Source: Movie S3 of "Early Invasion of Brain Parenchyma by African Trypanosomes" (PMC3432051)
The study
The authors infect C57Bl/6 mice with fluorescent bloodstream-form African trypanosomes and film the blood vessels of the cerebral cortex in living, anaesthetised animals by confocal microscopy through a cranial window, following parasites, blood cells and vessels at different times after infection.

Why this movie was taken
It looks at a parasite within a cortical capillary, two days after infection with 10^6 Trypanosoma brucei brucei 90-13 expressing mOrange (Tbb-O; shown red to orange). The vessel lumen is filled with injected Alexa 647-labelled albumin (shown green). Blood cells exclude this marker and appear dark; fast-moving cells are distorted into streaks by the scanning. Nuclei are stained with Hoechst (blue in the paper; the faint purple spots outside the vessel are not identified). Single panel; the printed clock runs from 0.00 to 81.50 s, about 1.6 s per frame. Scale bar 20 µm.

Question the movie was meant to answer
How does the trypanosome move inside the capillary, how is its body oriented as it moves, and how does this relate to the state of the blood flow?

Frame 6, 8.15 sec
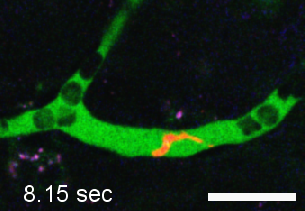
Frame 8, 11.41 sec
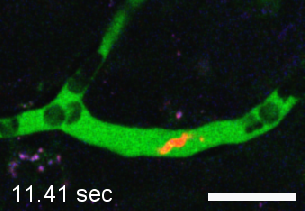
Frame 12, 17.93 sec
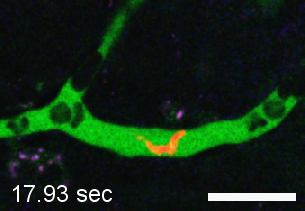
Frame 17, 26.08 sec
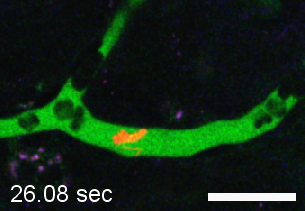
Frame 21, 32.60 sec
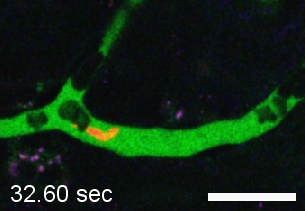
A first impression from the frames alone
Full end-for-end reversal in a lumen about 6 µm wide, followed by a sustained return run. Frames: the thin end points away from the junction at 13.04 s and toward it at 16.30 s, and then leads a run of about 10 µm against slight cell drift. Inference: the body must fold past itself within a space much narrower than its length. A similar whip-like turn is known for T. carassii in zebrafish capillaries without flow, but the turn here falls between samples.

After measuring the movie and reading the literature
A parasite turns around inside a brain capillary
In one movie of one mouse brain capillary with almost no blood flow, a single sleeping-sickness parasite about twice as long as the vessel was wide swapped ends between two pictures and swam back the way it had come, as the original authors had already shown.

What was not seen comes first: the turn falls between samples, the two ends carry no separate labels, and it happened once, in one cell.

A trypanosome swims in a capillary where blood flow has almost stopped. Its thick blunt posterior and thin flagellar end let its heading be read from shape. For ten frames the thin end points away from the junction and the cell moves that way at about 1 µm/s. At 16.30 s the thin end points toward the junction and leads a return run of 13-16 µm by frame 16, at about 1.6 µm/s, with a short setback at frames 17-18. Nearby dark cells creep the other way at about 0.15 µm/s, so drift did not carry it back. Fluorescence skew agrees in 8 of 9 frames before and 11 of 12 after. Frame 10 is ambiguous: one measure reads it as already reversed, tip width and eye do not. The swap took at most 3.3 s, probably 1.63 s.

Was it a true turn? Trypanosomes can also back up by reversing their beat, flagellum trailing. Here the thin end leads both ways, which speaks strongly against that. The lumen is 5.5-7 µm wide and the laid-out cell spans 10-14 µm, so a rigid swing would not fit if the vessel is about as deep as it is wide. Bending is inferred. Frames 7 and 17 show the flagellar part folded back beside the body and then released, so such shapes occur here. Whether the turn was a whip-like stroke or a tumble, and its trigger, are untested. Of five other movies opened, one (S1) shows a cell in tissue swapping polarity through folded shapes.

The paper already has this. The movie legend says the cell swims 'back and forth', and Figure 3 prints frames either side of this turn with arrows reversed; Figures 1 and 6 add nothing on it. Later work resolves the same act better: whip-like inversion of T. carassii in flow-free zebrafish capillaries, and U-turns of T. brucei in tsetse.

What remains is a number: one T. brucei about twice as long as its vessel is wide can turn within a few seconds. My searches found no published minimum turning space for bloodstream forms, which does not show there is none. Interest is low.

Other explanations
1. Beat reversal without turning: about 4%. It predicts the thin end trailing on return; the thin end leads in frames 11-22 (skew agrees in 11 of 12). Direct test, separate end labels, not available.
2. Passive flipping by residual flow: about 4%. Far cells drift the other way about ten times more slowly than the return run. Local eddies untested.
3. Different cells, or focus or scan artefact: under 2%. One continuous track, image drift 0.2 µm or less, projected area about 21-32 µm² over frames 1-22.
4. Dividing cell with two flagella: under 2%. One thin end stands out per frame, though frame 5 shows a split-looking thin part, probably motion during scanning; no nuclear count was possible.
Trigger: wall or cell contact versus random tumbling is open; one event cannot decide.

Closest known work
Nearest: PMC3432051 (opened): same event, plotted and captioned; lacks the measurements.
Nearest independent: PMC6759355, Dóró 2019 (opened): T. carassii in flow-free zebrafish capillaries inverts direction by a 'whip-like' motion using the 3D space; those vessels are about one red cell wide. Better resolved; different species and host.
PMC3499580, Heddergott 2012 (opened): T. brucei reverses its beat and backs up in close pillar arrays; beat reversal linked to reorientation. Differs: flagellum trailing there, leading here.
PMC5570225 (opened): confined T. brucei in tsetse reverse beat to change direction; mesocyclic forms make sharp U-turns. Other stages and host.
PMC4752354 (opened): reorientation after beat reversal among blood cells; no capillary.
PMC10745224 (opened): traps 4-8 µm high; no turning limit in passages read.
PMC12136433 (opened): simulation in bulk fluid.
PMC4541324 (abstract only): Paramecium bends to turn in narrow channels.
Left as new: only the approximate numbers for one T. brucei cell (turn time bracket, body-to-lumen ratio).

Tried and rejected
Width-based polarity was weak in frames 10, 23 and 35 (ratio 1.0-1.2). Quarter-area misread frames 7 and 17, and also reads frame 10 as reversed, which I attribute to a blurred faint posterior in its left quarter; that is a judgement, so the safe bracket for timing is given. Skew flips at 7 and 17 rejected as turns because polarity returned in the next frame. The 3 µm end-width test failed in most of frames 5-12 (extravascular spot taken as an end) and is not counted there. The first spot-drift check returned no values; its repeat was spoiled in frame 11 by the parasite, so image registration was used for drift. Contour lengths are projections and underestimate folded shapes.

